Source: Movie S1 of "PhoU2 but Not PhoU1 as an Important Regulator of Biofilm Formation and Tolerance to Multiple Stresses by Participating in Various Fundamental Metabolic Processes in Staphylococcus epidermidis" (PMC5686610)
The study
The authors delete phoU1 or phoU2, two genes related to a phosphate transport regulator, in the biofilm-positive clinical strain S. epidermidis 1457 and test growth, biofilm formation and stress and drug tolerance.

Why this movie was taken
It belongs to the test of biofilm formation under flow. The five movies appear to match five strains: parent, ΔphoU1, ΔphoU2, ΔphoU2 carrying phoU2 on plasmid pCN51, and ΔphoU2 with empty pCN51. Neither the file nor its caption says which strain this is; by order it may be the parent, but this is unsure. Bacteria were seeded into a BioFlux 1000 channel, left 1 h at 37°C, then given flowing TSB medium at 0.15 dyne/cm². The view is a single greyscale panel, apparently bright-field, with no fluorescent marker visible. Images were taken every 10 min; the movie has 97 frames, with no printed clock or scale bar.

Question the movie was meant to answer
How does the amount of bacteria in the channel change over time under constant flow?

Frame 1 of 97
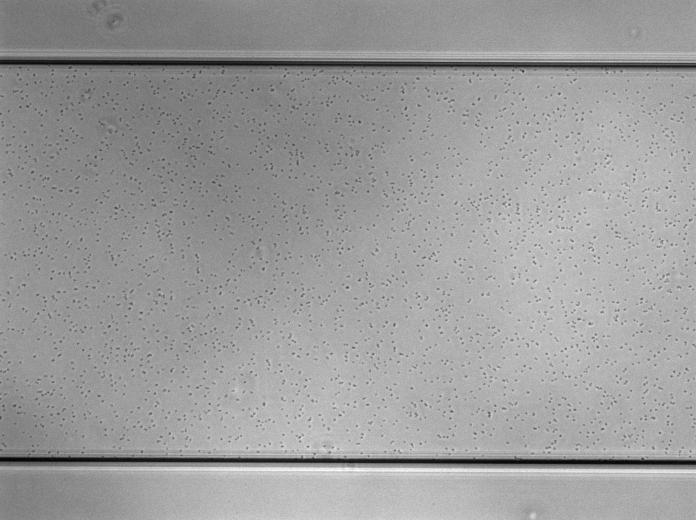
The *S. epidermidis* cells are at the starting point of biofilm formation, scattered across the channel floor after the one-hour seeding. Most are single cocci or pairs, with a few short rows and small clumps. The pairs are probably recently divided sisters, since staphylococci stay joined for a time after the septum splits. The cells lie fairly evenly between the two walls with bare surface around them, as expected if non-motile cocci settle where they land, and I see no microcolonies or layered growth. One frame cannot show how firmly each cell is held.

In other work on this species, surface proteins such as the autolysin AtlE help cells attach. The polysaccharide PIA, made by the *ica* operon and important in strain 1457, then glues daughters together, while phenol-soluble modulins help loosen mature biofilm. None of these molecules is labelled here.

Flowing TSB feeds the cells and carries off those that cannot hold on, so the biomass at any time reflects division and reattachment minus detachment. The study asks whether PhoU homologs, relatives of a regulator that links phosphate uptake to metabolism, shift that balance. The strain here is uncertain, so this movie alone cannot assign a role to either gene.

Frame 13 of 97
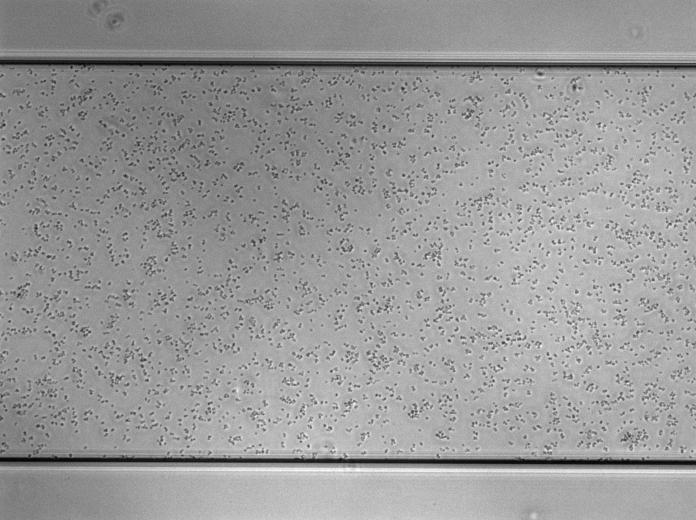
The attached cells have moved from settling to multiplying, and many are now founding microcolonies. Over these two hours, single cocci and pairs become groups of four to a dozen or more, with little change in the first 40 minutes and clear crowding from about one hour on. That delay probably reflects lag, as seeded cells adjust to fresh, warm TSB. Groups thicken where small clusters already sat, including one near the lower wall that is now dense and perhaps starting to stack, so division in place is the main source. A few clumps arrive from the flow: one lodges near the upper wall within 40 minutes and stays.

Most daughters lie flat and loosely spaced, so adhesion holds them against the shear, but PIA itself is not visible. Many singles and pairs remain, and the overall gain looks smaller than unrestricted growth at 37°C would give. Slow starters or daughters lost to the flow could each explain that; ten-minute sampling cannot separate them.

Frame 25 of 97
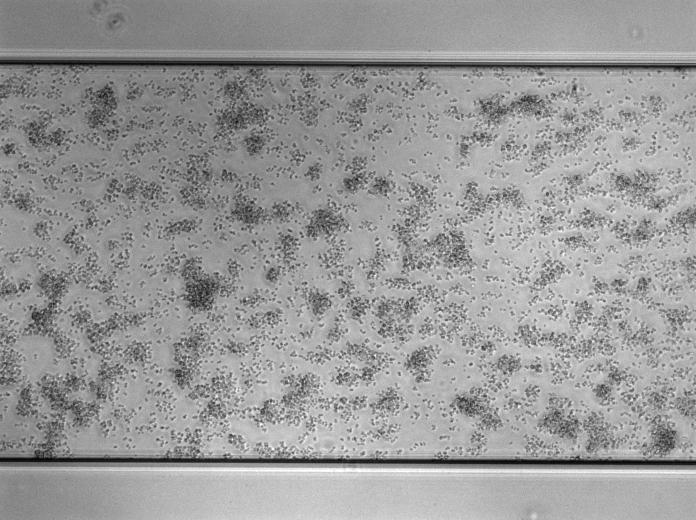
The microcolonies have begun building upward into three-dimensional biofilm, with multiplication outpacing loss to the flow. For about the first 40 minutes the cells mainly fill in existing groups; over the last 60 to 80 minutes many become dense, dark piles, some merging with neighbours. The darkening suggests stacked cocci, which hide the surface and block more light. Accelerating division probably drives this, and it weakens the idea of lasting growth restriction, though stacking and imported clumps also add to the darkening. PIA would plausibly bind daughters into piles, but it is unlabelled.

Growth is not purely in place, which qualifies my earlier note. From about three hours on, several clumps creep the same way along the channel, presumably downstream. One dense clump appears within ten minutes beside a smaller resident cluster, which keeps its own place, so the newcomer was probably brought in by the flow. It then moves on by about a sixth of the channel width in ten minutes, and afterwards slows while enlarging. Its cells seem to cohere better than they grip the floor, so shear may roll or slide them, collecting others. Singles and nearly bare gaps remain, so colonization is patchy.

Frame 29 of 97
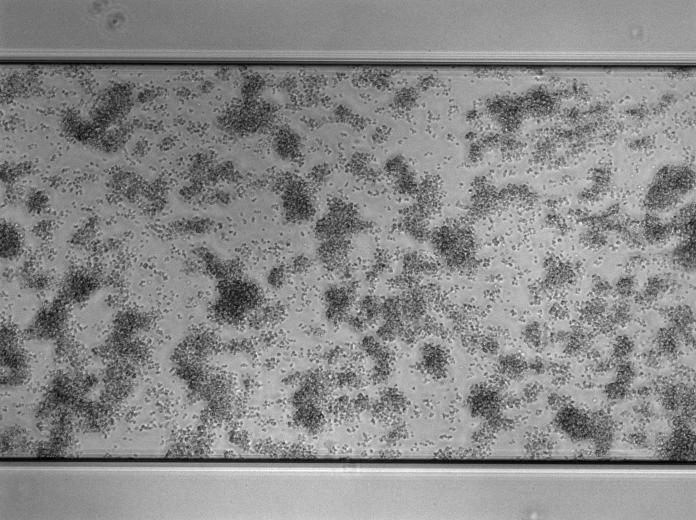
The biofilm is still growing, and the flow is now also gathering its pieces together, so that its clumps become larger and thicker over these 40 minutes. Neighbouring microcolonies creep in the same direction at different speeds, so some catch up and fuse. Near the upper wall, two separate clumps join in the last ten minutes; in mid-channel, a loose group is drawn into the clump ahead of it. The densest clump advances steadily, darkens as cells pile up, and keeps a trailing tail of cells, as if cohesive material were being stretched by shear. Some nearby small clusters barely move, probably because taller piles feel more drag.

Division still supplies new cells, since stationary patches thicken too, and more than half of the biofilm hardly shifts between images. The number of clumps has hardly fallen, so fusion is only beginning to reshape the biofilm, and its share relative to division cannot be measured here. Dense clumps also enter from upstream, so biomass in this view includes imports. Nearly bare floor lies behind one moving clump, suggesting that it carries its cells along. PIA or another matrix component could provide this cohesion, though neither is visible. Rolling and sliding remain indistinguishable.

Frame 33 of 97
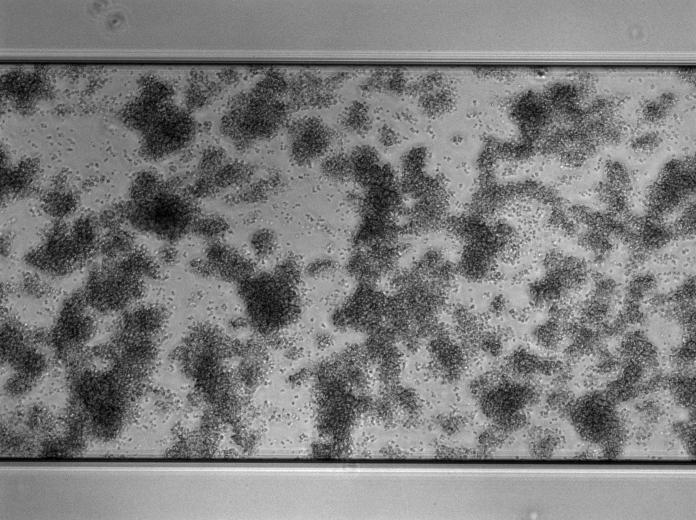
Clump gathering is now remaking the biofilm into large, thick aggregates separated by cleared floor. In mid-channel, one dense clump catches the slower one ahead within about 20 to 30 minutes, and the two form a ridge across the channel, leaving few cells behind. The V-shaped clump near the upper wall advances, compacts and darkens, and the floor in its wake also thins out. Moving piles probably collect weakly held cells, though some may simply wash away.

Growth at one spot is not always division. In the last ten minutes, a very dark pile appears where a loose, nearly stationary patch had been. That is too fast for doubling, so a clump from upstream probably landed on the patch, or the patch was gathered into it. Farther downstream, many patches thicken with little displacement, which fits continued division. Cohesion among cells still appears to exceed their grip on the floor, while total biomass in view keeps rising.

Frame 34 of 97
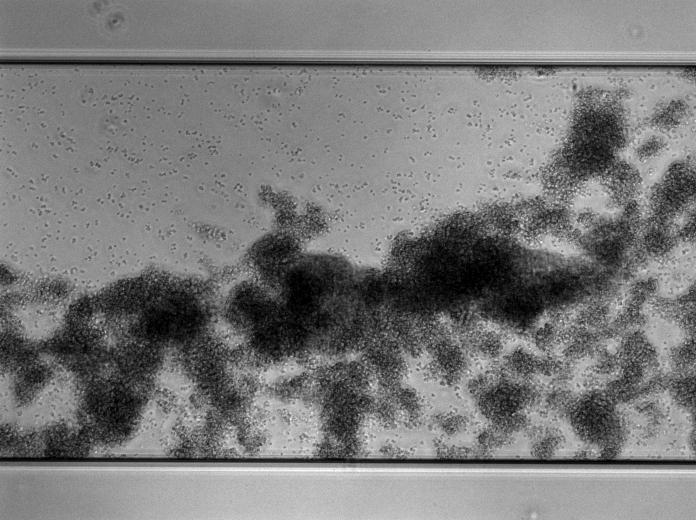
The biofilm has partly lost its hold on the floor. Within ten minutes, nearly all the microcolonies in the upper half of the channel are gone, and a very dark, thick ridge now runs along the middle. This is far too fast for growth or gradual dispersal, so a mechanical failure is likely: a large clump, a loosened sheet or an air bubble probably swept through, peeling off clumps and packing many into the ridge. The sideways displacement toward mid-channel argues against simple downstream creep. In the related S. aureus, cells can leave the floor in a sudden release called exodus (PMC6637047), but packing of intact material into a ridge fits that less well.

Patches near the lower wall and farthest downstream hardly move, while the clump near the upper wall is compacted downstream. Scattered cocci and pairs remain on the cleared floor, including where clumps had sat; they either gripped the surface better or have just settled there. Aggregates again appear to cohere better than they adhere. Biofilm cover drops by more than half in the upper half but rises in the lower half, so the whole view loses only about a fifth of its cover. The biofilm as a whole blocks more light than before, so much of the stripped material was probably restacked or replaced by imports; the opaque ridge hides the exact balance.

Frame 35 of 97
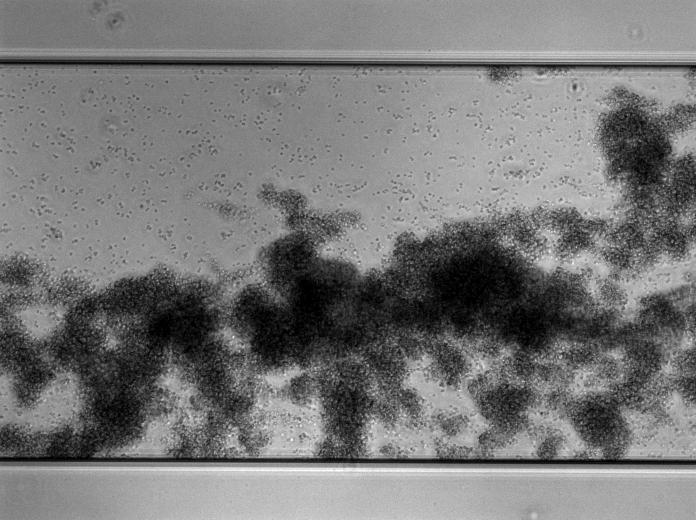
The biofilm is back to slow creep and stretching after the sudden stripping, so that loss looks like a discrete failure rather than the start of continuous washout. The mid-channel ridge stays in view and shifts only slightly downstream, probably because its cells remain linked to one another and to slower patches beside it. Its downstream end draws out into a longer, blurred tail, perhaps cohesive biomass lifted off the floor and pulled by shear like a streamer, and a thin arm on its upper side also lengthens downstream.

The clump near the upper wall slides farther, pulls in its trailing cells and packs against neighbours ahead, leaving only sparse cells behind. Patches by the lower wall barely move, and many cocci on the cleared floor keep their places, so they are held, not drifting past. Some biomass also enters upstream. Ten minutes shows mostly rearrangement, with little visible regrowth on the bare floor.

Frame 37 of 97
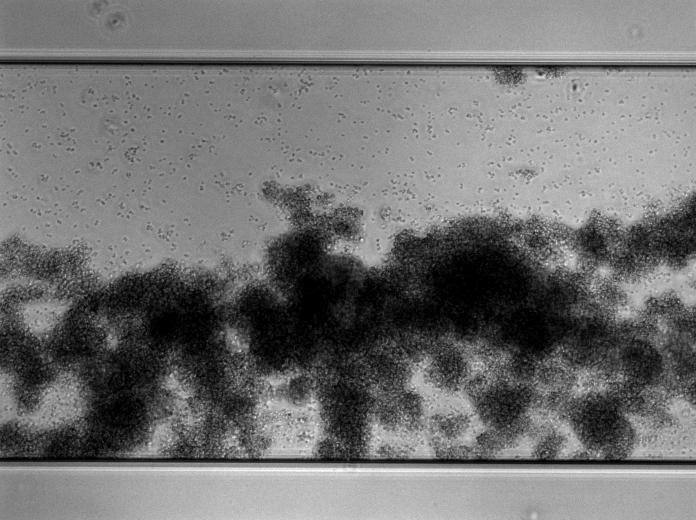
The biofilm loses its last large holdfast in the upper half of the channel, so the earlier stripping was not a single isolated failure, as I suggested. Within the first ten minutes the dense clump near the upper wall leaves its place, and a dark mass now sits lower, at the downstream edge of view. The clump probably peeled off and swung downstream on its looser base, which stays behind and compacts, though some of it may have washed away.

The next ten minutes bring mainly consolidation. The mid-channel ridge holds its position while it and the patches toward the lower wall darken and fill in, consistent with division plus packing. Its blurred tail becomes less distinct as darker patches appear below it, perhaps because the strand settled or broke. A loose group beside the ridge's upper arm disappears as the arm becomes more compact, so it may have been pulled in. A small patch on the upper wall gains nearly half its area in 20 minutes while staying in place, so its cells are growing there, perhaps with help from captured cells. The cleared floor stays sparse, with many cocci still attached and little sign of microcolony regrowth.

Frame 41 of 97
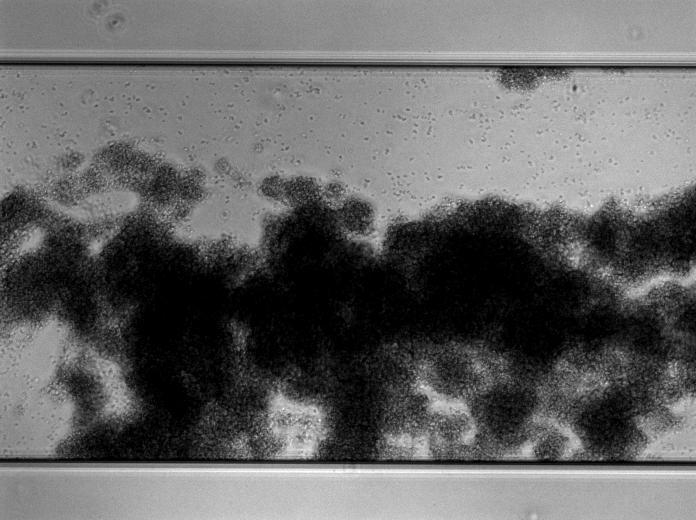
The biofilm is thickening in place while its upstream part starts to slide and pile against the anchored ridge. For the first 20 minutes the ridge and its neighbours mostly darken and fill small gaps, which fits division. Over the next 20 minutes the upstream mass moves downstream and packs into a nearly opaque block, opening floor behind it near the lower wall. A looser lobe swings out over the cleared upper floor and stretches into a perforated arch. The sheet probably lost grip upstream and buckled against the firmer ridge, though imported clumps may add to it.

The cocci on the upper floor become sparser, by roughly a quarter, and several small groups disappear, so earlier attachment there was not lasting. With the lower half increasingly blocked, medium may be diverted through this open lane, raising local shear, but flow is not measured here. The upper-wall patch still grows steadily, to nearly twice its area, so persistent colonization remains possible there. Biomass in view goes on rising, through growth plus accumulation.

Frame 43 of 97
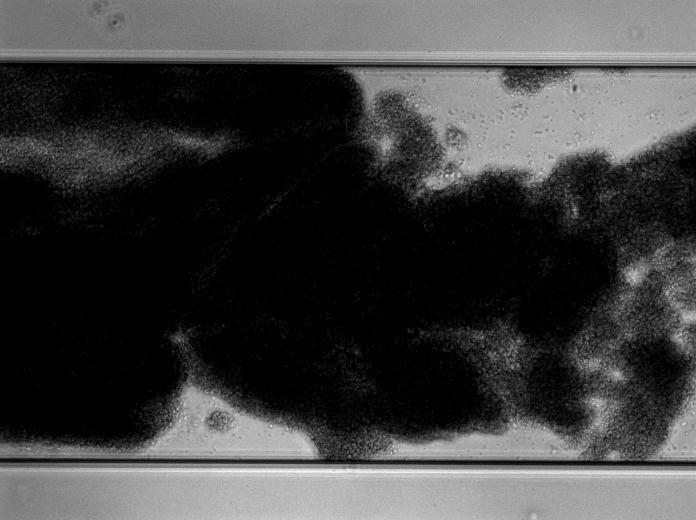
A huge cohesive biofilm mass has arrived from upstream and rammed the resident biofilm, so the jump in biomass here is mostly import, not division. In the first ten minutes the resident upstream edge keeps sliding and packing, baring more floor by the lower wall, while a dense rounded front just enters near the upper wall. Ten minutes later opaque material spans almost the whole upstream channel, and its granular texture suggests packed cocci rather than an air bubble. A faint oblique seam, ending in a notch near the lower wall, probably marks where the two masses meet.

The resident ridge shifts downstream and compacts, and the perforated arch seems to be crushed into a lobe ahead of the front. Much of the lower-wall biofilm, which I had called firmly held, loses contact with the wall, though one foothold remains. The upper-wall patch stays put. The open lane is now obstructed upstream, so pressure on the plug may be rising, but that is unmeasured.

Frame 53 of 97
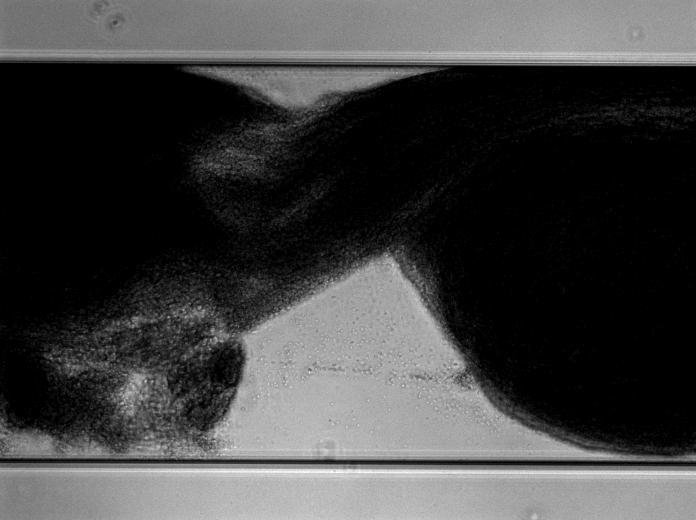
The biofilm jams into a nearly channel-wide plug, holds, then yields abruptly. Over the first 50 minutes the imported mass pushes downstream and compacts, overrunning the upper-wall patch. Its advance slows and almost stops by the end of the next half hour, probably because packing and wall friction balance the fluid push. The lower-wall foothold slides along with the plug, so it was not the firm anchor I suggested.

A short slip of about a tenth of the channel width follows, and within the last ten minutes the plug is displaced or replaced, leaving a wide gap of floor beneath an oblique neck that joins two dense masses. Slow creep, a small slip and then a large one suggest that back-pressure overcame its grip, though pressure is not measured. The gap's straight edges and curved striations in the downstream mass suggest cohesive, viscoelastic material stretched and sheared. The gap might be the old seam torn open, but sampling cannot confirm this.

Scattered cocci and a streak along the flow axis lie over the exposed floor, either shed by passing biofilm or still trailing from it. Covered area falls, but opacity hides how much biomass was lost, and division cannot be judged.

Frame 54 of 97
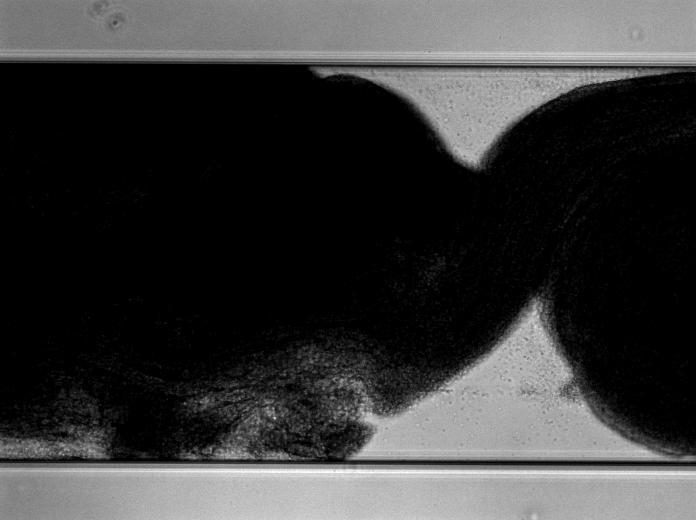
The plug is sliding downstream as one cohesive body, and it bends and packs at its neck instead of breaking. The neck travels well down the channel in ten minutes yet still joins the two masses. The upstream mass advances farther than the downstream one, so the lower gap narrows, as expected if a slower mass ahead is being shoved from behind. The neck also swings away from the upper wall, opening a second, deeper notch. With curved striations still in the downstream mass, this suggests soft viscoelastic biofilm buckling into a fold, though uneven wall grip could also turn it.

Pale areas in the upstream mass become opaque, through compression or thicker material arriving; growth cannot be separated from these. A looser, perforated layer by the lower wall moves along too and may be a sheared margin. Scattered cocci dot the newly bared floor near the upper wall, left behind or freshly deposited. The streak and its small clump have shifted roughly with the downstream mass, so they are probably a trailing strand, not a deposit fixed to the floor.

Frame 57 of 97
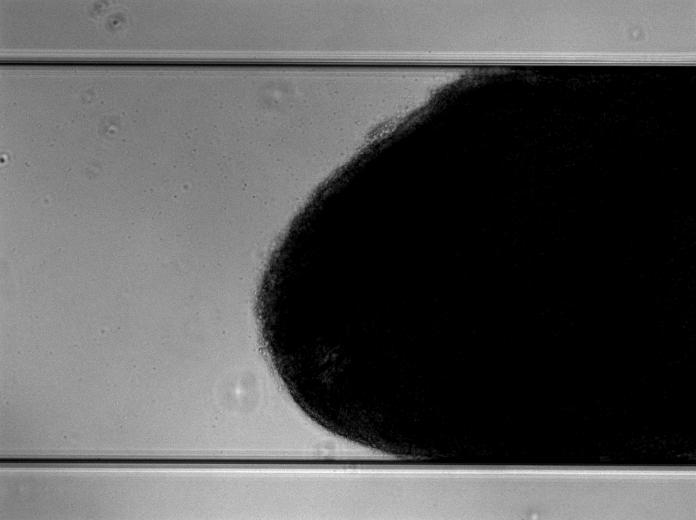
The plug loses its hold and slides out as one sloughing body, taking most of the local biofilm with it. In the first ten minutes its core and upper side creep downstream while the perforated layer by the lower wall, which had moved with the plug before, barely moves. That layer is now a gripping, sheared margin, so the plug shears internally as well as sliding. Cells crowd the lower gap too fast for division; they were probably shed or trapped in sheltered fluid.

Ten minutes later the neck has left view and the wall layer has followed, with strands drawn out along the flow. By the next frame a smooth, rounded rear has passed well into view, probably the plug's trailing end, and the mass is almost uniformly opaque. The rear was still out of view ten minutes earlier, so it advanced at least two-thirds of the channel width. Slow yielding followed by fast slip suggests wall adhesion failed before cohesion.

The floor upstream shows only faint, sparse specks and almost none of the dark cocci that stayed after the earlier stripping, so covered area drops by export, not cell death or halted growth.

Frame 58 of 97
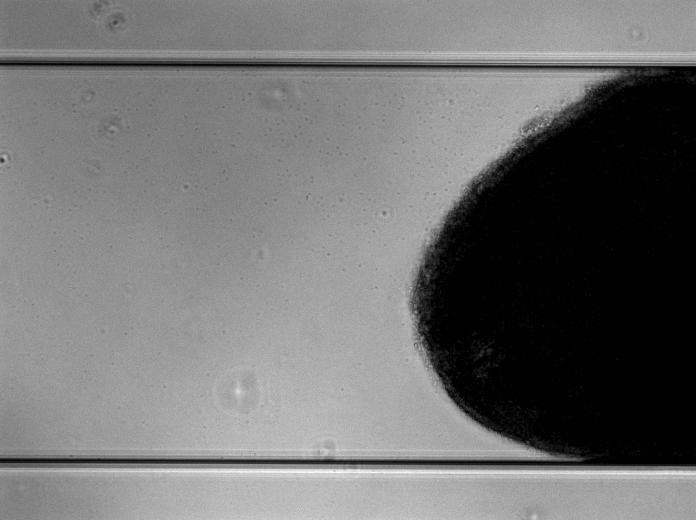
The plug keeps sliding out as a nearly rigid body, which supports reading its rounded end as the true rear. In ten minutes the rear moves downstream by about two-fifths of the channel width, slower than in the interval before. Its curved outline, a ragged bump on the upper flank and a paler patch inside all travel almost the same distance, so the packed cocci hold their places relative to one another. Cohesion, plausibly from PIA or another unlabelled matrix component, still exceeds grip on the walls and floor.

The plug is not simply drifting: freely carried material would probably cross this view in seconds at the stated shear, so wall friction, or resistance farther downstream, still seems to brake it.

The newly exposed floor carries only scattered faint specks, somewhat more toward the upper wall. Farther upstream a few distinct dots keep their places, but most specks do not, so few attached cocci seem to have survived the plug's passage and the rest may be cells drifting past. Local biomass falls through export, with no clear regrowth.

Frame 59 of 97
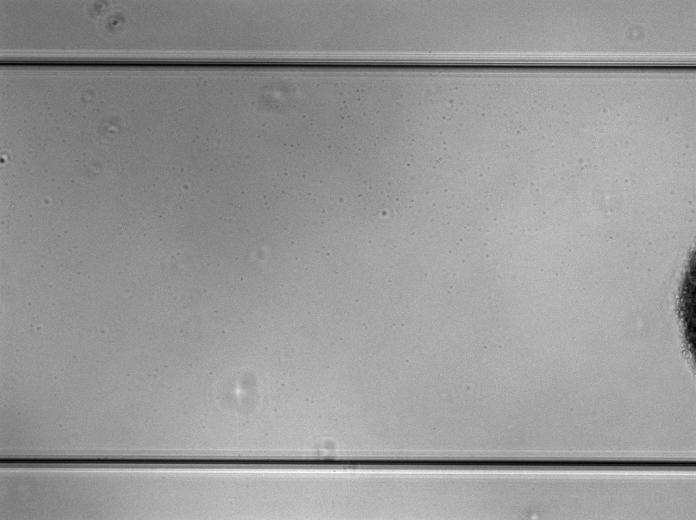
The plug has almost finished leaving this stretch of channel, and its slide has sped up again. Its rear advances about two-thirds of the channel width in ten minutes, against roughly two-fifths in the interval before, and only the tip of its granular, rounded end remains in view. Its pace is therefore uneven, as in stick-slip, not steadily accelerating. The exposed part keeps its curvature and position between the walls, so the packed cocci still move together. Grip on the channel is probably weakening, or resistance farther downstream is falling as the plug shortens or breaks up there; neither is visible.

The floor it crossed holds only isolated specks, denser toward the upper wall, with no attached sheet or microcolony left behind. Failure therefore occurred mainly at or near the surface, not within the biofilm. Only a few distinct upstream dots hold their places, and some of these are fixed marks; most specks are not where any were ten minutes before, so they are probably drifting or briefly held cells. Local biomass is now near its lowest so far through export, and few cells are left attached to restart colonization.

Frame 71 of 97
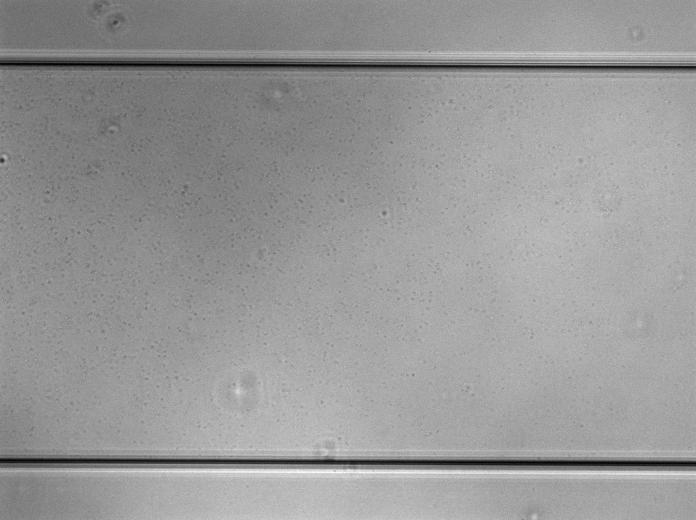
The biofilm has left this stretch, and cells now mostly pass over the floor without recolonizing it. The plug's rear is gone within the first ten minutes. Over roughly the next 70 minutes, cell-sized specks more than double in number and then level off. Yet fewer than one in five reappears in the same place ten minutes later, where nine in ten of the seeded cocci did at the start. That share is no lower after 100 minutes than after ten, so the matched ones are mostly fixed marks. Only some twenty new specks have kept a place for half an hour.

The increase therefore probably reports cells carried close to the floor or touching it briefly, perhaps shed by biofilm remaining upstream, out of view. Specks are densest upstream, but uneven focus could cause that gradient.

No compact groups form, whereas two hours at the start gave clusters of four to a dozen. Shed cells may make less PIA or surface adhesin, the plug may have left the surface less adhesive, or the medium may be depleted; none of these can be distinguished here. Attached biomass remains far below the earlier biofilm, with no clear recovery.

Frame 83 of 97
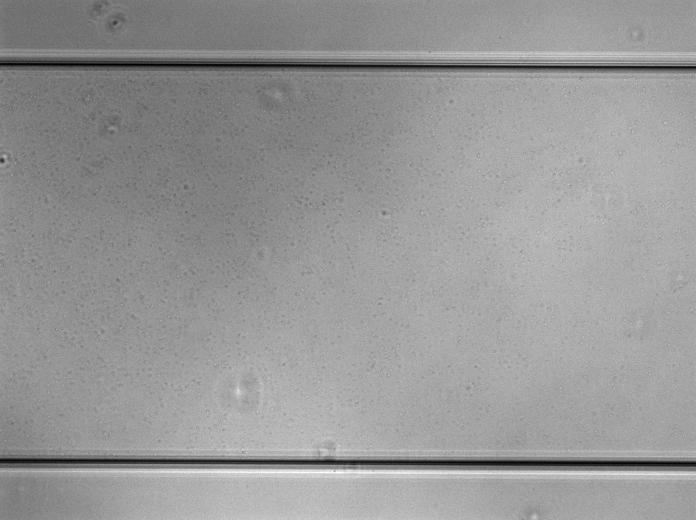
Recolonization has not started: over two hours the floor keeps a thin scatter of cell-sized specks, with no net gain and no new microcolonies. Only about one speck in six is found in the same place ten minutes later, little more than chance would give once fixed marks are counted, so most are cells drifting close to the floor or touching it for less than one interval. Some two dozen specks that arrived after the plug left do keep a place for half an hour, so a little attachment occurs, but none of them founds a group. The specks are still densest upstream, which could reflect supply from biofilm out of view or uneven focus.

At the start, a similar period was enough for founders to build groups. Lag cannot be the main reason, because hardly any cells stay long enough to be resident. Weak initial attachment fits better. Reduced adhesin or PIA in shed cells, a surface changed by the plug, or nutrient depletion by upstream biofilm could contribute, but none is measured. Local biomass stays low.

